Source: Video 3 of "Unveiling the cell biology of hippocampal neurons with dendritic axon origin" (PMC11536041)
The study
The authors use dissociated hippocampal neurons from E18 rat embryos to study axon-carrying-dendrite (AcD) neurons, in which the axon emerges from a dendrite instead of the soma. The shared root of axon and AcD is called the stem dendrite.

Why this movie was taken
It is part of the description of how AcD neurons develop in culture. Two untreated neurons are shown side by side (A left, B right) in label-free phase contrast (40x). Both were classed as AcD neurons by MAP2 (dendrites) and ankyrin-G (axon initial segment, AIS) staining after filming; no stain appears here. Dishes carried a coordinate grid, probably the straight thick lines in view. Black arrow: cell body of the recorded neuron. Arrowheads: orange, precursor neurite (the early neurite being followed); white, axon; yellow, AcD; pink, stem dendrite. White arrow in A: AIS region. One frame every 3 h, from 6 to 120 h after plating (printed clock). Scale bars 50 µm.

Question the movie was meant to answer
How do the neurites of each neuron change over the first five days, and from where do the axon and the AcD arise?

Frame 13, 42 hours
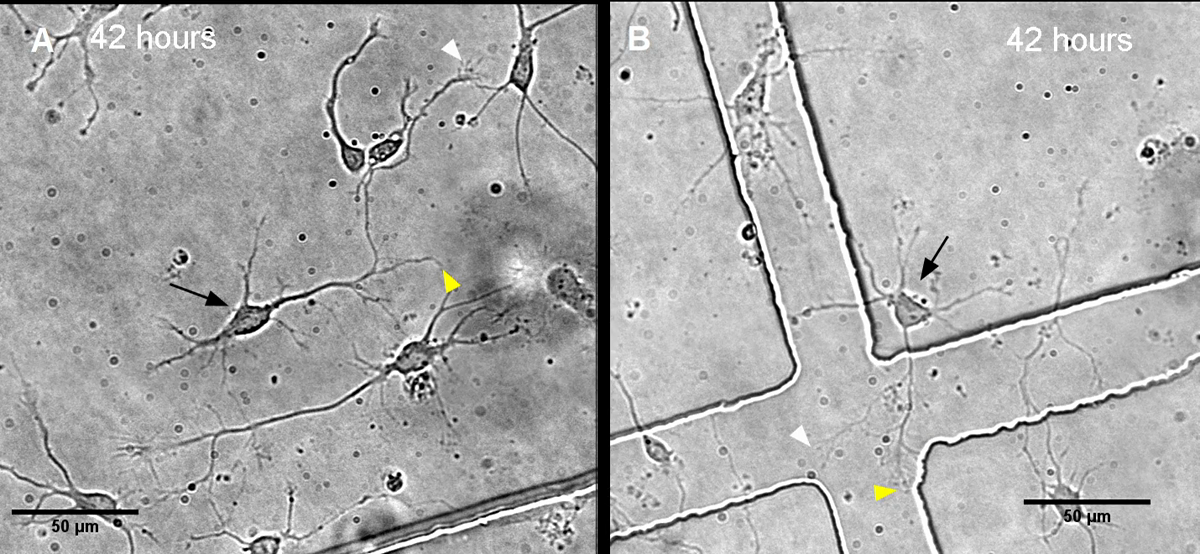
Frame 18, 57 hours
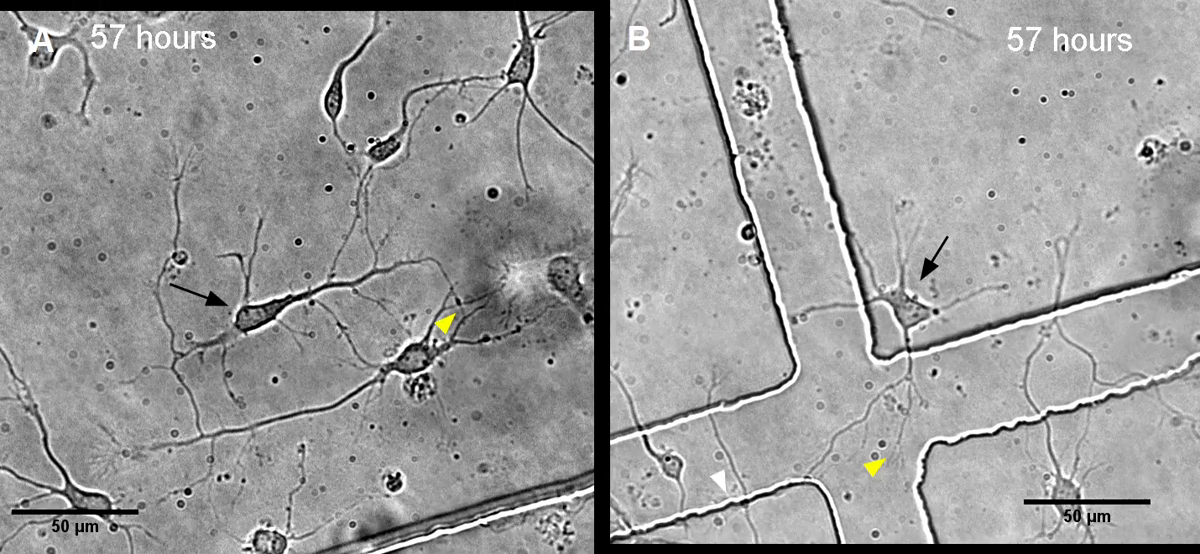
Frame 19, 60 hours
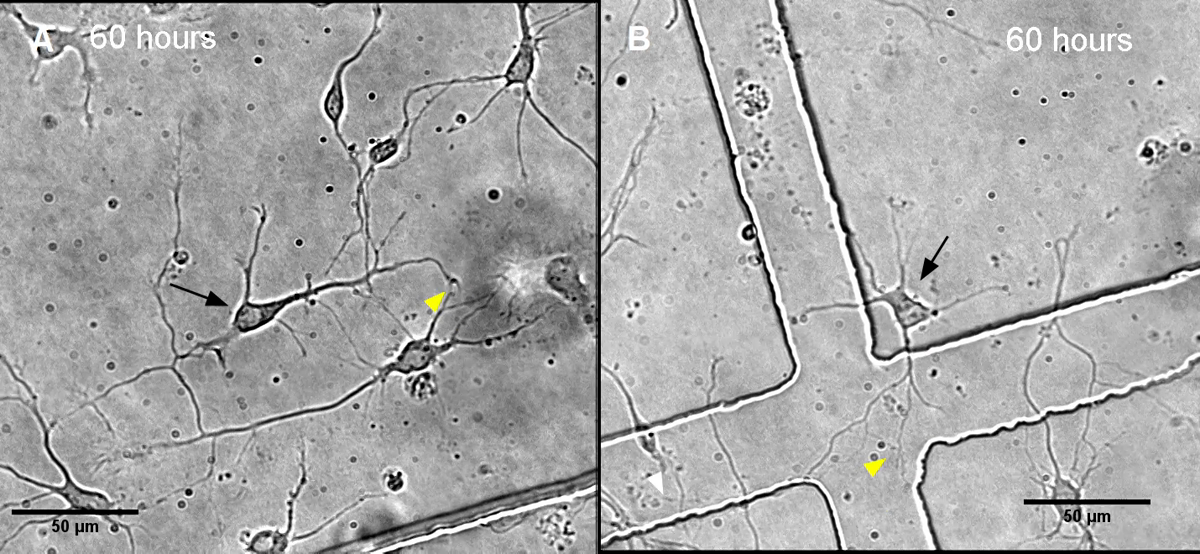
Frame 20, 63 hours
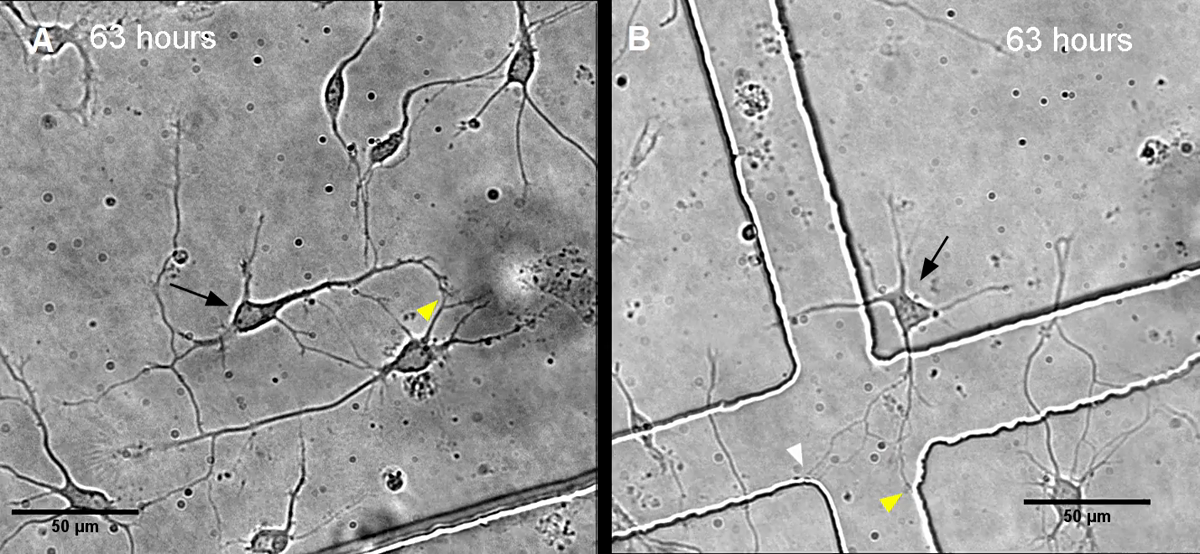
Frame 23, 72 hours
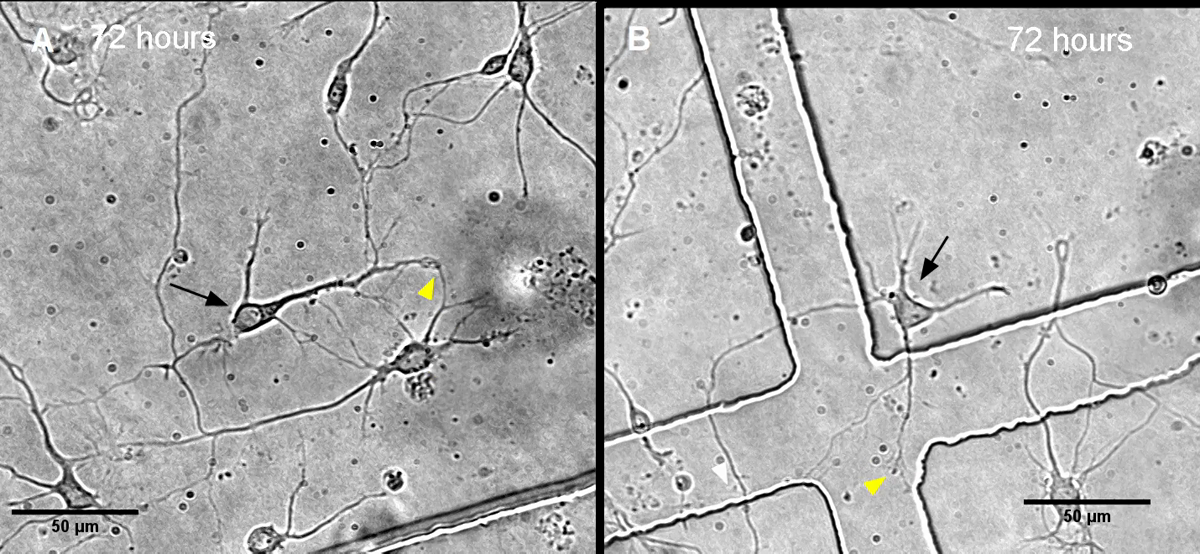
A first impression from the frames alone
The trunk changes arms: the late side branch becomes the smooth continuation and the original tip becomes the thin arm. At 33 h the precursor runs straight into the AcD and the axon is a short side stub. At 75 h and again at 117-120 h the thick stem curves smoothly into the axon-side process while the AcD leaves as the thinner arm; at 102 and 114 h the AcD is the straight continuation again. The geometry is seen. Branch thickness generally follows microtubule content and tension. I infer that the two arms compete for stem microtubules and can exchange dominance repeatedly, within one frame interval in the case of 114 to 117 h. If so, final anatomy would not reveal which arm came first.

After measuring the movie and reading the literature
A nerve-cell fork bends late; no takeover shown
In one cultured young neuron the fork between axon and dendrite arm swings once, in the last two frames, after the axon arm has slowly become darker; the repeated trading of dominance that was proposed is not seen.

The proposal cannot be decided here on its own terms: there is no tubulin, EB3 or force signal at this fork, and frames are 3 h apart. What can be tested, its predicted pattern, came out against it.

The first reader saw the stem of neuron A switch repeatedly between axon and AcD. In the pixels there is one clear switch. Between 114 and 117 h the AcD goes from the straighter arm to a thin arm leaving at about 80 deg, while the stem points into the axon side. Of 28 frames from 39 h on, only the last two show the axon as the straighter arm at every measuring length. The starting point was also misread: at 33-36 h the neurite already bends toward the axon side and the AcD is kinked. At 75 h the picture looks smooth into the axon, but no measuring length makes the axon straighter. The two decisive frames are less sharp than their neighbours, and nothing after them shows whether the state lasts.

Thickness, read as phase darkness, follows its own slow course. The axon base more than doubles from 51-72 h to 105-120 h, while the AcD falls slightly. The ratio is positive in all six frames from 105 h, before the swing, so it does not switch with the angle. The arms do not trade darkness: detrended correlation is weakly positive here and in Video 2. Strong partition would have been detected; weak partition would not.

A neighbour's process reaches the stem at about 51 h and then slides along or crosses it. It correlates with axon darkness, yet the axon rise remains when frames with a strong neighbour line are dropped. It may still push or pull the fork.

I favour passive reshaping by contacts and tension plus axon maturation (60%). Two facts weaken it: the AcD tip is already free at 114 h without a kink, and tip anchoring does not predict AcD darkness late. Axon darkening recurs in Video 2, but there the AcD darkens too and the ratio has no trend, so arm overtaking is seen in one fork only.

The paper already reports that either arm may arise first (16 against 6 of 22 cells, Fig. 1 F; this cell in Fig. S1 G), and gives mature microtubule polarity (Fig. 2), but no fork geometry over time. Moving vertices under tension are known. What remains is one more example, at an axon/AcD fork, with cause untested.

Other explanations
1. Repeated competition for stem microtubules with exchange of dominance (about 8%). For: neurite width tracks microtubule number in hippocampal cells (PMC4805541); axon/AcD darkness crosses over once, late. Against: arms not reciprocal in 2 of 2 forks measured (Video 3A and Video 2); 1 swing, and the ratio was already positive before it. Not excluded: weak partition; the test has 98% power for 70% shared variance, 65% for 50%, 31% for 30%. Video 4 shows no clear alternation in one mature cell over 5 min (rho -0.19, p 0.31; coarse regions), not a decisive test.

2. Neighbour's process or zippering of the arm bases makes the apparent change (about 22% as main cause). For: apex slides about 12 px; the dark upward line at 114 h is the crossing process; axon and neighbour darkness correlate (rho 0.46, p 0.02). Against: axon rise persists when the neighbour is faint or is controlled for.

3. Focus or contrast (about 10%). For: both swing frames are less sharp. Against: stem and reference neurite keep their darkness; apex and AcD base move, which blur alone would not do.

4. Travelling shaft swellings cause the AcD's two-fold fluctuations (about 30%, for those fluctuations only; not exclusive with the others). No actin label.

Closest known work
Nearest: PMC5478281 (opened passages): axon vertices move when tension and adhesion change, and it cites earlier force-balance work on branch points. Same physics expected; there the cells are unbranched olfactory axons and forces are measured. Left as new here: one example at an axon/AcD fork, without forces. 
PMC11536041 (source, opened): same neuron, origin of the arms, no fork geometry over time. 
PMC4805541 (opened passages): transient widening of hippocampal neurites with more microtubules; separate neurites, not two arms of a stem. 
PMC3911915 (opened passages): tubulin-competition model of branch length, compared with a cerebellar neuron movie. 
PMC8714070 (opened passages): hippocampal branch stability by precursor type. 
PMC10690106, PMC9159751, PMC12141203: abstracts only.

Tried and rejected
Reciprocal darkness: none in 2 of 2 forks (rho +0.20 or +0.08; Video 2 +0.28). Axon/AcD ratio rise as a general feature: no trend in Video 2. Neighbour as sole cause of axon rise: not supported. AcD thickness set by tip anchoring: p 0.04 over all frames but 0.71 after 75 h. Thickness exchange between 114 and 117 h: none shown. Limits: angles depend on window length (AcD straighter by more than 20 deg in 4, 16 or 24 of 28 frames with 8, 14, 20 px), only the last two frames are window-independent reversals; frame 32 could not be aligned on debris; frame 30 traces poorly; Video 2 traces sometimes put the fork too low.

